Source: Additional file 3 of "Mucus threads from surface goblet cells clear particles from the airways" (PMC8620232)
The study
The authors examine mucus on living airway explants from newborn wild-type piglets, newborn piglets lacking the CFTR channel (a cystic fibrosis model) and weaned pigs, using video microscopy, high-resolution fluorescence imaging and electron microscopy. They ask where the different mucus structures come from and how they move. Normal mucus is transparent, so dyes, lectins or added particles are used to follow it.

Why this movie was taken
To follow particles placed on the airway surface. The tissue is an opened, living wild-type newborn piglet trachea. Negatively charged, carboxylate-modified red fluorescent beads (40 nm, 580/605 nm) were added before the dish was tilted 20 degrees, head end uppermost, at 37 °C with little liquid, giving an air–liquid interface. The bright orange-yellow signal is taken to be bead fluorescence; no separate mucus stain is mentioned for this movie. It is a single-panel, low-magnification stereo-microscope time-lapse covering 5 min, played at 16× speed. There is no printed clock or scale bar, and the head-end direction is not marked in the frame.

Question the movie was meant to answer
How are the beads distributed on the airway surface, and how, if at all, do their arrangement and position change over time?

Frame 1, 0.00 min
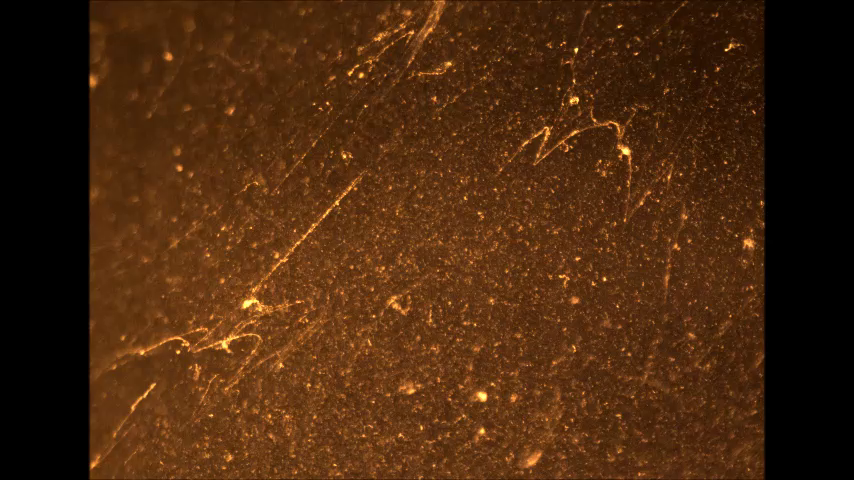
The piglet trachea is a self-cleaning surface: ciliated cells beat in a thin liquid layer and push mucus toward the larynx, while surface goblet cells and submucosal glands supply the mucins. In earlier piglet work, glands extrude MUC5B bundles that goblet-cell MUC5AC coats and probably tethers, and chloride- and bicarbonate-rich fluid helps the mucin unfold (PMC5596833). This wild-type tissue should have that secretion intact. The beads test whether particles stay scattered or are gathered by otherwise transparent mucus, and whether cilia then carry them away, uphill if the head end is uppermost.

At the start, the beads are already unevenly distributed. Many form a fine speckle that could lie on the epithelium or float in the liquid above it, while others line long, narrow strands and brighter clumps, so mucus has probably begun collecting them. Single 40 nm beads cannot be resolved here, so the visible specks are probably aggregates or beads held on mucus. Several strands are straight and roughly parallel, as if pulled taut by ciliary drag against an attachment; others are sharply bent or looped, suggesting slack or local snagging. They look like gland bundles, but in earlier work the same kind of bead did not colocalise with lectin-stained MUC5B bundles, and what it bound was left open (PMC5596833). The strands may therefore be other mucus, such as goblet-cell threads. One frame cannot show transport or its direction.

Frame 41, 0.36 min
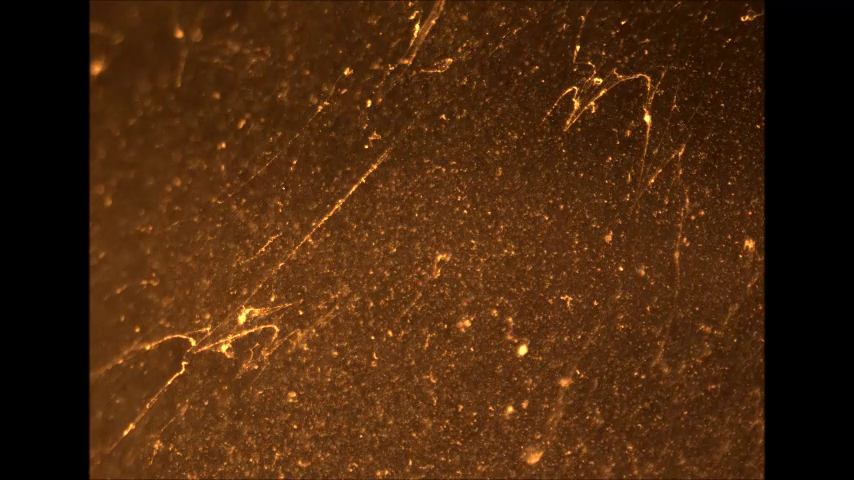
Two opposed streams now share this trachea. Mucus clumps and a free strand move together in one oblique direction, parallel to the long straight strands, while most of the fine bead speckle in the central and lower field drifts the other way, at roughly a third to a half of the brightest clump's pace. Cilia are the likely motor for the mucus, probably toward the larynx, though neither cilia nor the head end can be identified. The speckle probably rides in liquid at another height, draining down the tilted tissue or returning beneath or above the mucus.

The long strand is drawn out. About 15 s in, it slips forward within one second, while the bright clump at its base stays put and a thin line still joins the two. A hold near the base probably gave way, leaving the strand paid out or stretched from there. Beside it, another strand travels up to the held tangle and appears to meet it. The folded strand across the field also advances, but its trailing limbs outpace its leading part and bunch up, so something probably slows the front.

A small squiggly clump drifts backward at about the speckle's pace and a few clumps stay put, so whole-tissue drift cannot explain the movement. Adhesion or mucin tethers could hold the static ones.

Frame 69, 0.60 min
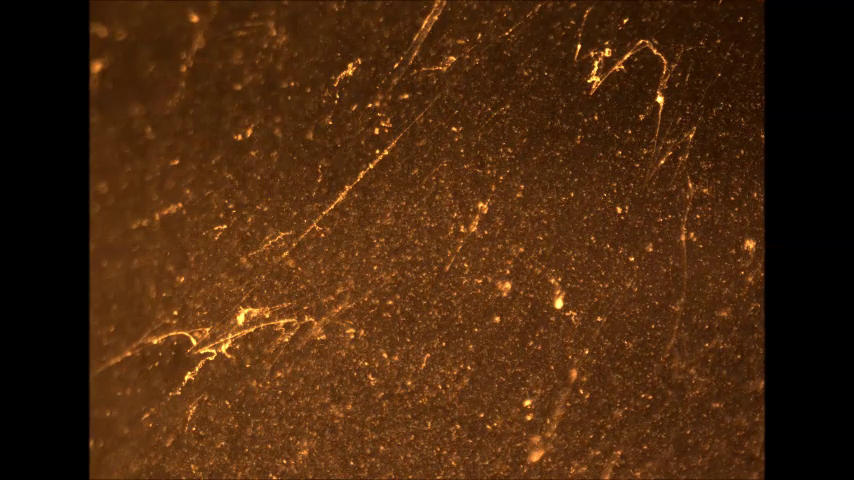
Cilia probably keep pulling mucus in the same oblique direction, but drag and tethering decide whether a strand stretches or crumples. Near the long strand, a thin straight one gathers within seconds into a compact clump, while its leading end hardly moves. Its rear probably came free and was swept forward against a held front, though elastic recoil could contribute.

The strand that reached the held tangle likewise shortens and bunches behind it, while the loop ahead opens out and extends downstream. The long strand's tip advances further, and more than the part near its base, which fades; that graded movement means stretching, perhaps with partial detachment. In the folded strand, the bright knot moves less than the arch and the crumpling limb, so extra drag probably acts at that knot.

Free clumps travel steadily, and one trails a lengthening tail. The brightest draws level with the small squiggle, which keeps drifting backward at the pace of the surrounding speckle. It is probably riding the same reverse liquid flow, so height above the cilia may decide which way a particle goes. Several other deposits remain fixed.

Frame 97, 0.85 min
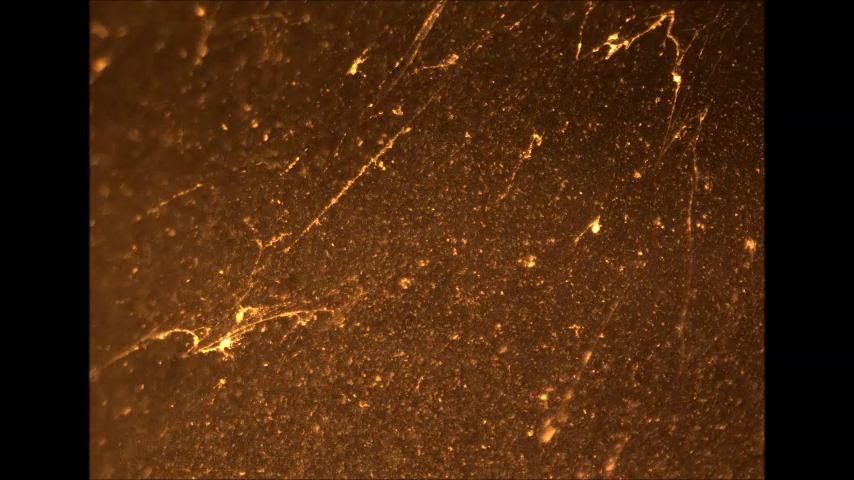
Ciliary drag probably keeps carrying mucus along the same oblique path, and local resistance now reshapes it as it goes. The brightest free clump advances quickly while its thin tail moves more slowly. The tail begins ahead of the clump, swings sideways as it is overtaken, and ends trailing behind. The opposing bead-laden liquid could drag the tail back, or something could snag it. A smaller clump nearby starts forward, then nearly stalls, suggesting it met adhesion or a tether taking up slack.

At the held tangle, the trailing strand is pulled in and packed into a bright knot, while the forward limb straightens and extends. The upstream arch and original bright clump stay put, so this tangle collects arriving mucus, at least for now. A beaded link again runs from that clump toward the long strand, which weakens my earlier suggestion of detachment.

Toward the edge of the field, a lumpy strand is drawn out straight. The folded strand moves on, its knot still lagging behind the arch.

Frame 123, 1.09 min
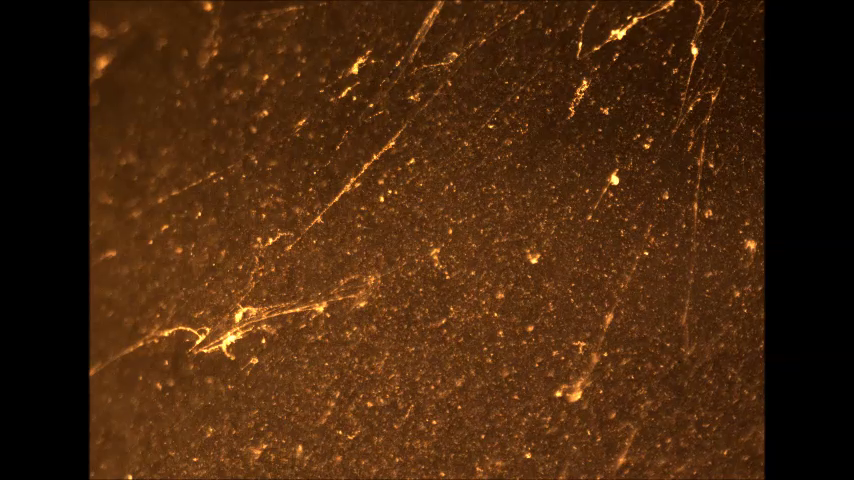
Ciliary transport probably keeps going, and this interval shows how the place where mucus is held decides its shape. In the folded strand, one limb that had been crumpling is now drawn nearly straight between a stationary rear end and the arch, which leaves the field. That rear end sits where the limb met the tip of a thin strand already held there, so it was probably caught, and the knot on the other limb cannot be the only source of resistance. That knot still moves forward steadily.

A free strand does the opposite: it travels far downstream while its tail catches up and folds into a short, crumpled body, as expected with little rear restraint. The brightest free clump continues at a fairly even pace with its tail lengthening behind, consistent with more drag on the tail. Not far from its path, the stalled clump has barely moved, so local adhesion seems likely.

The held tangle keeps its base while its forward limb extends further, again consistent with anchored mucus being stretched or paid out. Moving clumps of all sizes share the oblique direction, whereas the fine speckle and the squiggle still go the other way.

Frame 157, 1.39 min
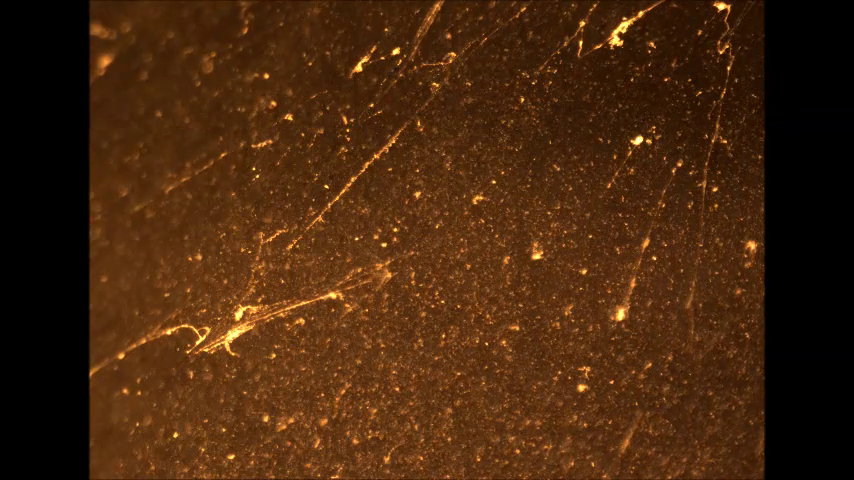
Ciliary clearance and mucus capture now happen side by side. The crumpled free strand travels up to a bright, bent strand, the limb of the folded strand that was drawn straight, whose rear corner stays fixed. There the two overlap in a larger knot, probably through mucin adhesion, though overlap at different heights is possible. The other limb of the folded strand, with its bright node, moves out of the field, so one strand has been partly cleared and partly held.

Across the tissue, a heavier strand advances about twice as far as the brightest free clump. Its bright rear clump gains on its front, so the strand shortens and leaves behind a slower small piece it had been touching. The brightest clump and its tail now move almost as a unit, suggesting that whatever was slowing the tail has eased or been matched by tension in it.

Close to the heavy strand's former position, the squiggle drifts backward with the speckle around it. The held tangle's forward limb keeps lengthening from its fixed base, while a loose piece slips past. The long strand no longer moves measurably, consistent with a taut, anchored strand.

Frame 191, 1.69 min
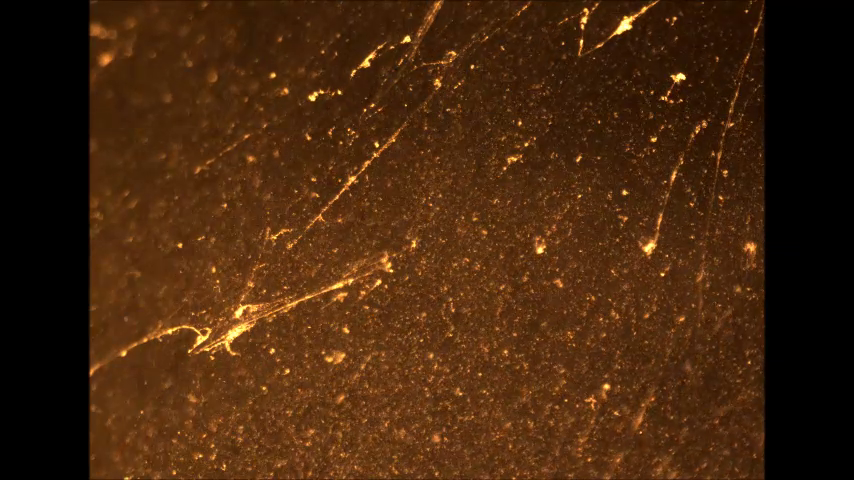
Cilia probably keep the free mucus moving, and the two limbs of the folded strand now part company. The last of the limb that carried the bright node leaves the field early on. The other limb remains, and its rear corner hardly shifts while free clumps travel far, so the attachment at that corner is holding.

The brightest clump carries its tail at nearly constant length for most of the interval. The tail then shortens by about half within seconds while the clump moves on. Probably its end released a snag and recoiled, though part of it may have broken off or folded.

In the heavy strand, the rear clump still outpaces the front, so the strand keeps shortening. Another clump is drawn out into a short beaded string as it travels, the opposite deformation under the same overall transport.

The strand captured on the bent strand stays there as a more compact knot, which favours real adhesion over chance overlap. The held tangle keeps its base, but its forward limb barely lengthens now, perhaps because it is nearly taut. The squiggle slips backward with the speckle, whose reverse flow has quickened slightly since the start.

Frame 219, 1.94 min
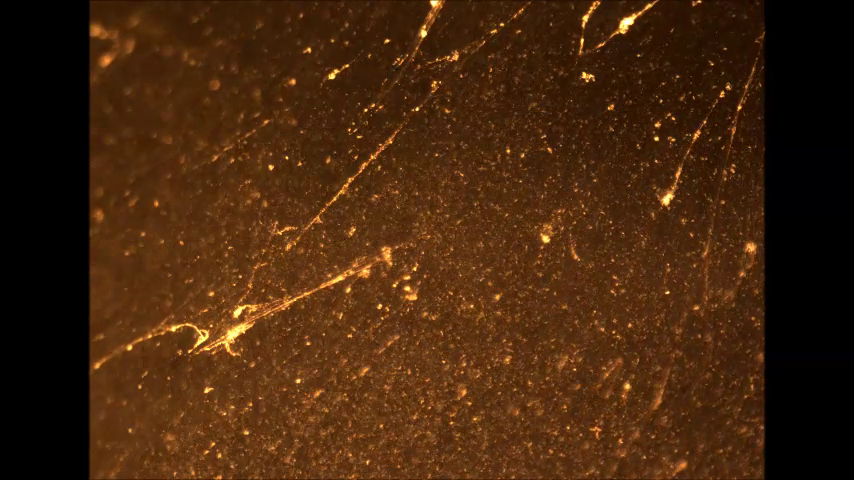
Cilia probably keep feeding mucus forward, and what each piece meets decides whether it is cleared, compacted or caught. The brightest clump travels steadily with its shortened tail, then lunges forward at about 1.82 min, several times faster than before, and is gone from view a second later. An unseen mucin tether recoiling ahead of it could have snatched it out of the field, though lifting away from the surface cannot be excluded.

Behind it, a loose beaded string draws together within seconds into a compact body, then travels about twice as far as the heavy strand and nears the bent corner where another strand was held. Elastic recoil or the rear catching up could explain this compaction. The heavy strand still shortens, but more gently.

Near the field edge, another beaded piece reaches a taut strand, lines up along it and seems to join it, suggesting that strands collect passing mucus. Capture is not automatic, though: a loose clump slips past the held tangle's whole forward limb. That limb hardly lengthens and its threads lie closer together, consistent with a taut, anchored bundle.

The formerly stalled clump creeps forward, so its hold is yielding slightly, whereas the squiggle continues backward in the reverse flow that carries the speckle.

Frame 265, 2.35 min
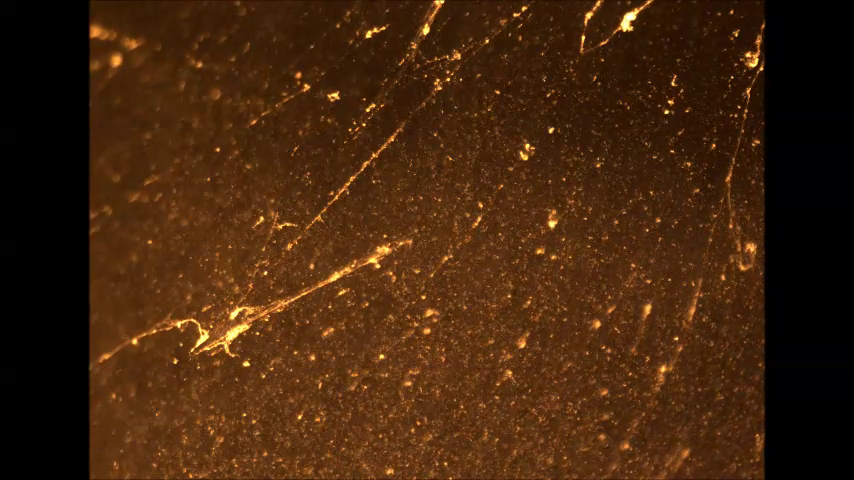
Cilia probably keep loading moving mucus onto strands that are themselves held, and one of these anchors now shows itself. Near the edge of the field, the lower part of the taut strand bends into a hook running back to a ring-like clump that has hardly moved, while a bright node on the strand travels steadily forward. The strand is therefore probably tethered at that clump and being drawn out, although overlapping threads could contribute. The heavy strand catches up beside it, its rear clump finally overlapping the same line, which may be another capture.

The loose clump that slipped past the held tangle starts slowly near the limb's tip, then travels at about twice that speed once clear of it, consistent with local drag or brief adhesion there. It covers roughly ten times the distance of the creeping clump nearby, so their restraint differs greatly.

The compact body reaches the bent strand and stops being distinguishable, probably by joining it. The tangle's base stays fixed while its forward threads draw into a narrower bundle.

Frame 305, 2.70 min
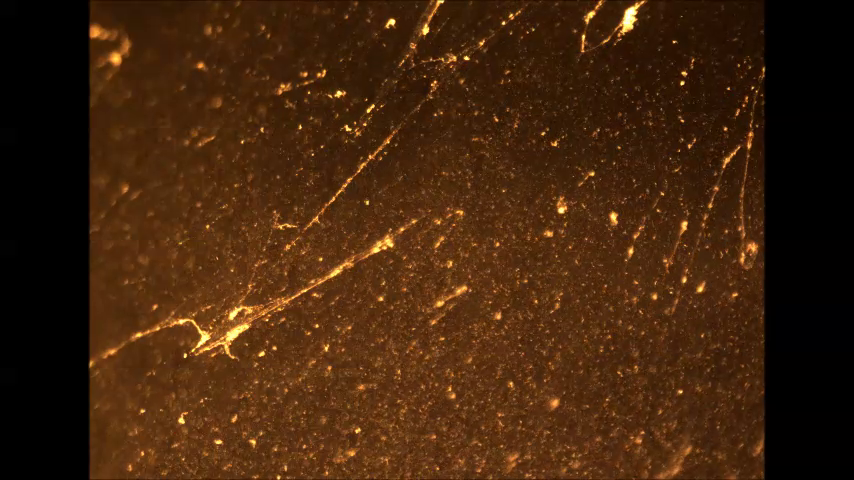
Cilia probably keep transporting mucus in the same oblique direction, and this interval strengthens the case for tethering. Near the edge of the field, the kinked strand is pulled straight within about ten seconds while its rear clump stays fixed, as expected when slack is taken up against an attachment.

The heavy strand's rear clump moves on along that line and leaves the field within seconds, so its overlap was not a lasting capture at that spot. A second strand follows it from upstream. Its body draws out into a long beaded line as it advances, and its front bends to meet the tethered strand, which suggests capture there.

A loose clump travels to the held bent strand with a beaded tail following. It merges with the bright knot, which enlarges while the strand's corner stays put, another sign that anchored mucus collects passing material. Other free clumps keep a similar course and draw near the still-creeping clump, whose restraint therefore looks local. The held tangle's base is unchanged. Between the strands, the speckle's reverse flow continues, now faster than at the start.

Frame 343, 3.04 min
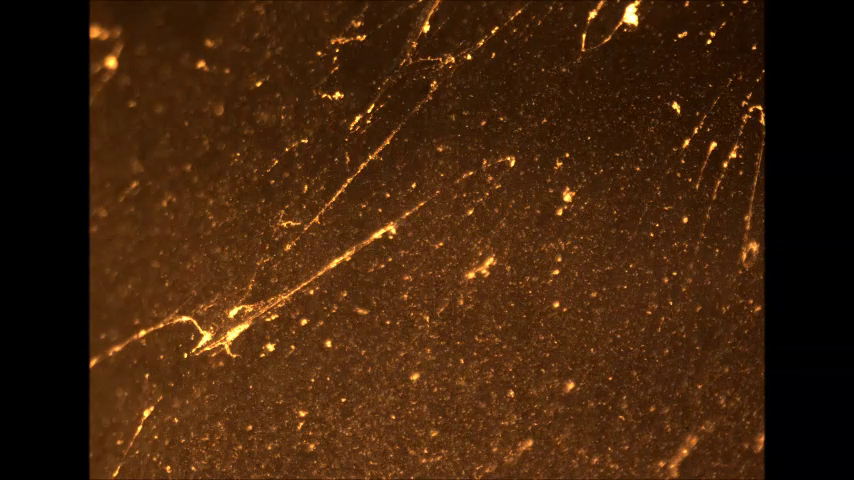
Cilia are probably now drawing fresh length out of mucus that remains anchored. At the held tangle, the base stays fixed and the thick limb creeps only slightly, while a thin, hooked thread advances steadily from its front and now appears continuous with it. Thread is probably pulled or paid out of the bundle, although a loose thread could have lined up with it. My earlier view that the limb was nearly taut therefore fits its thick part only.

Near the edge of the field, the second strand's front reaches the tethered strand and forms an arch with it. The tethered strand's rear clump does not move, consistent with capture onto an anchored strand.

A free clump passes the creeping one and covers about ten times its distance, so that restraint is local. Another clump slips past the tangle's base uncaught. Elsewhere, an elongated pair packs into one compact body as it moves, and a new strand enters upstream, showing that supply continues.

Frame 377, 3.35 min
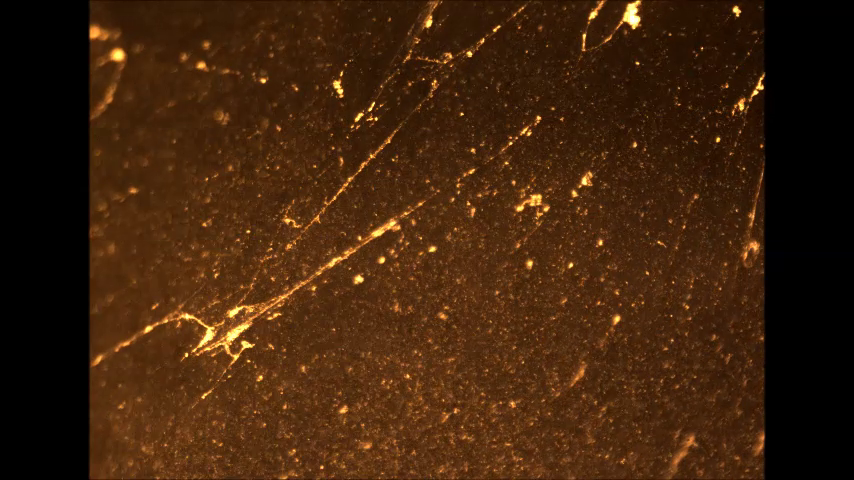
Ciliary pull is probably now stretching the held tangle at its front while new mucus reaches its base. The thick limb barely moves, but the thread ahead of it advances steadily, loses its hook and straightens. A sparse stretch has opened between the two, so the thread is probably thinning or pulling free; a very thin, poorly bead-coated link could still connect them. At the base, an arriving strand reaches the fixed mass and its front bends there, perhaps the start of capture. Meanwhile, several round clumps run close beside the limb uncaught, so proximity alone does not bind mucus.

The compact body moves about half as far as a free clump behind it, then opens into an irregular, branched form within seconds, perhaps from uneven drag or a released fold. The small creeping clumps ahead still lag. Near the edge of the field, the arch leaves as the rest of the second strand follows, yet the tethered strand's rear clump remains fixed, showing that its anchor still resists transport.

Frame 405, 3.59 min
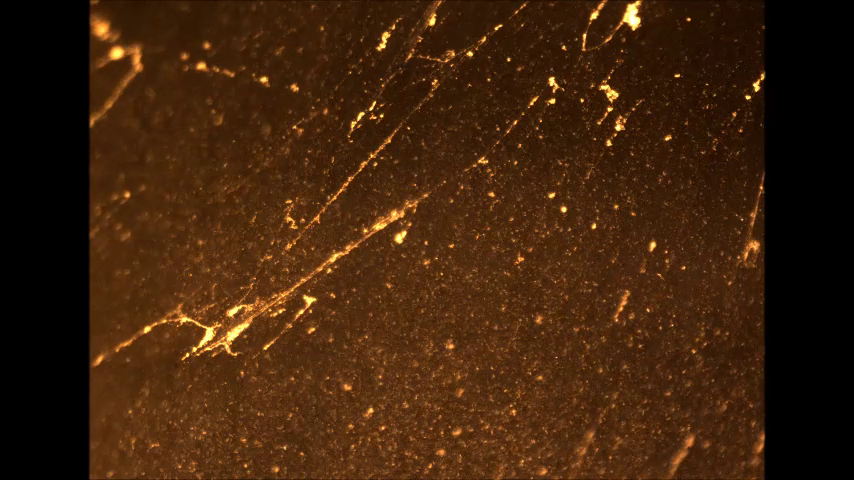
Cilia are now pulling the front thread away from the held tangle. The tangle's thick limb stays nearly in place, while the sparse gap ahead of it widens and the thread advances. A small clump also separates from the thread's tip and moves on. The thread still travels only about a quarter as far as the branched mucus nearby, so a thin unseen link or surface adhesion probably still restrains it.

The bent strand at the tangle's base slides past and straightens behind its leading clump. That corrects my suggestion of lasting capture, though a short remnant may have stayed behind.

Passing the limb is not without effect either. One round clump slows beside it and the clump behind closes up until they appear joined, while a third runs on past the whole thread. The branched body draws out and overtakes the small clumps ahead, which now advance more freely, so their earlier hold has loosened. The bent strand near the field edge keeps its corner and knot fixed.

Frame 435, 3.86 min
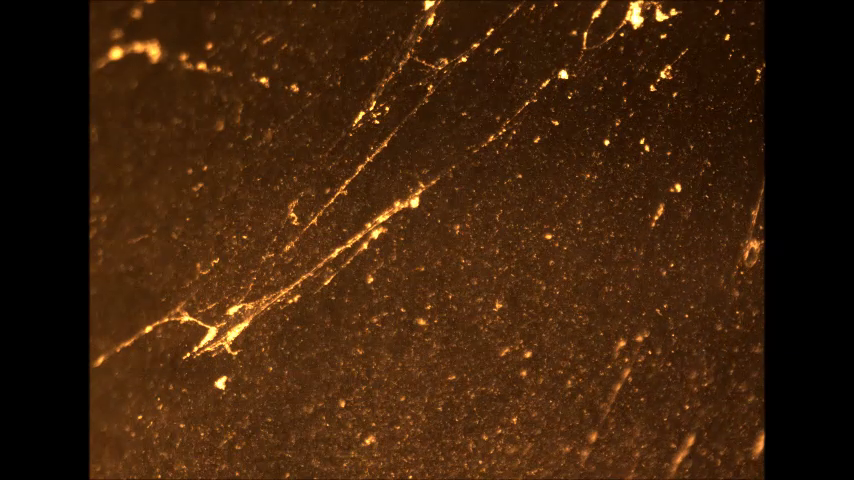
Cilia probably keep driving free mucus forward and packing some of it against held pieces. At another bent strand, near the opposite edge of the field, the limb trailing upstream sweeps into the corner within about ten seconds and crumples. Its rear was probably released, while the corner creeps only slightly, so the front still resists.

The round clump slowing beside the thick limb ends up touching its tip, and the strand that had passed the tangle's base slides along the limb's flank. Both may be captured, but contact alone cannot prove adhesion.

The clump I described as separating from the front thread has compacted and now creeps at roughly the thread's pace, several times slower than free clumps nearby. The two are therefore probably still linked, and the sparse bead line back to the limb supports a thin connection there too.

The branched body reaches the bright knot of the long-held bent strand and comes to lie just beyond it, a possible capture. Meanwhile, a new bright clump enters upstream and travels freely.

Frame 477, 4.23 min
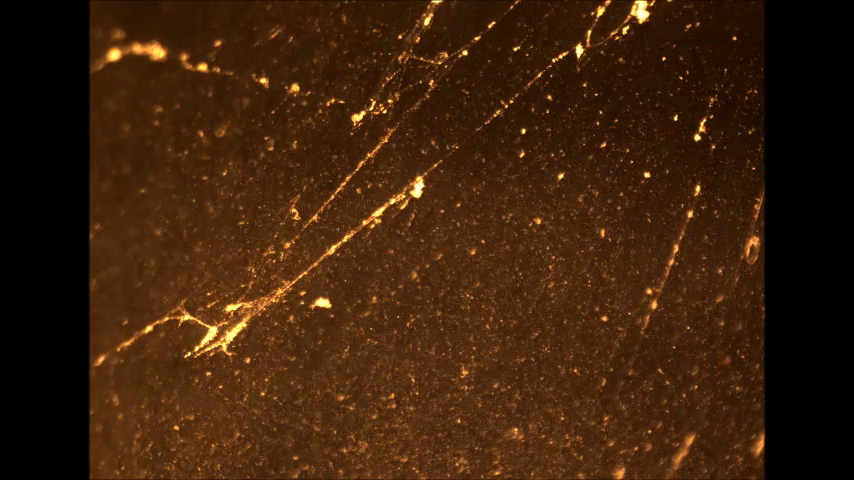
Cilia probably keep delivering free mucus to the held tangle, and its limb now behaves like a trap at its tip. The strand sliding along the limb's flank catches up with the round clump within about 15 seconds, stops and packs against it while its tail gathers behind. The enlarged tip then hardly moves, which favours real adhesion over chance contact. Capture remains selective: the new bright clump passes the tangle's base at a steady pace, changing shape only slightly.

The thread beyond the limb still advances about a quarter as far as that clump and keeps its fine bead line back to the tip, supporting a link under tension. Its front clump now meets the corner of the held bent strand downstream, so mucus probably begins to bridge two restrained masses. The branched body has moved on past that strand's knot, so my suggestion of capture is weakened.

Near the long strand, a small piece travels past a stationary curl, then reaches the bright rear end of a neighbouring strand. Mucus at that spot can evidently still be transported, so the curl is probably held by adhesion or a tether.

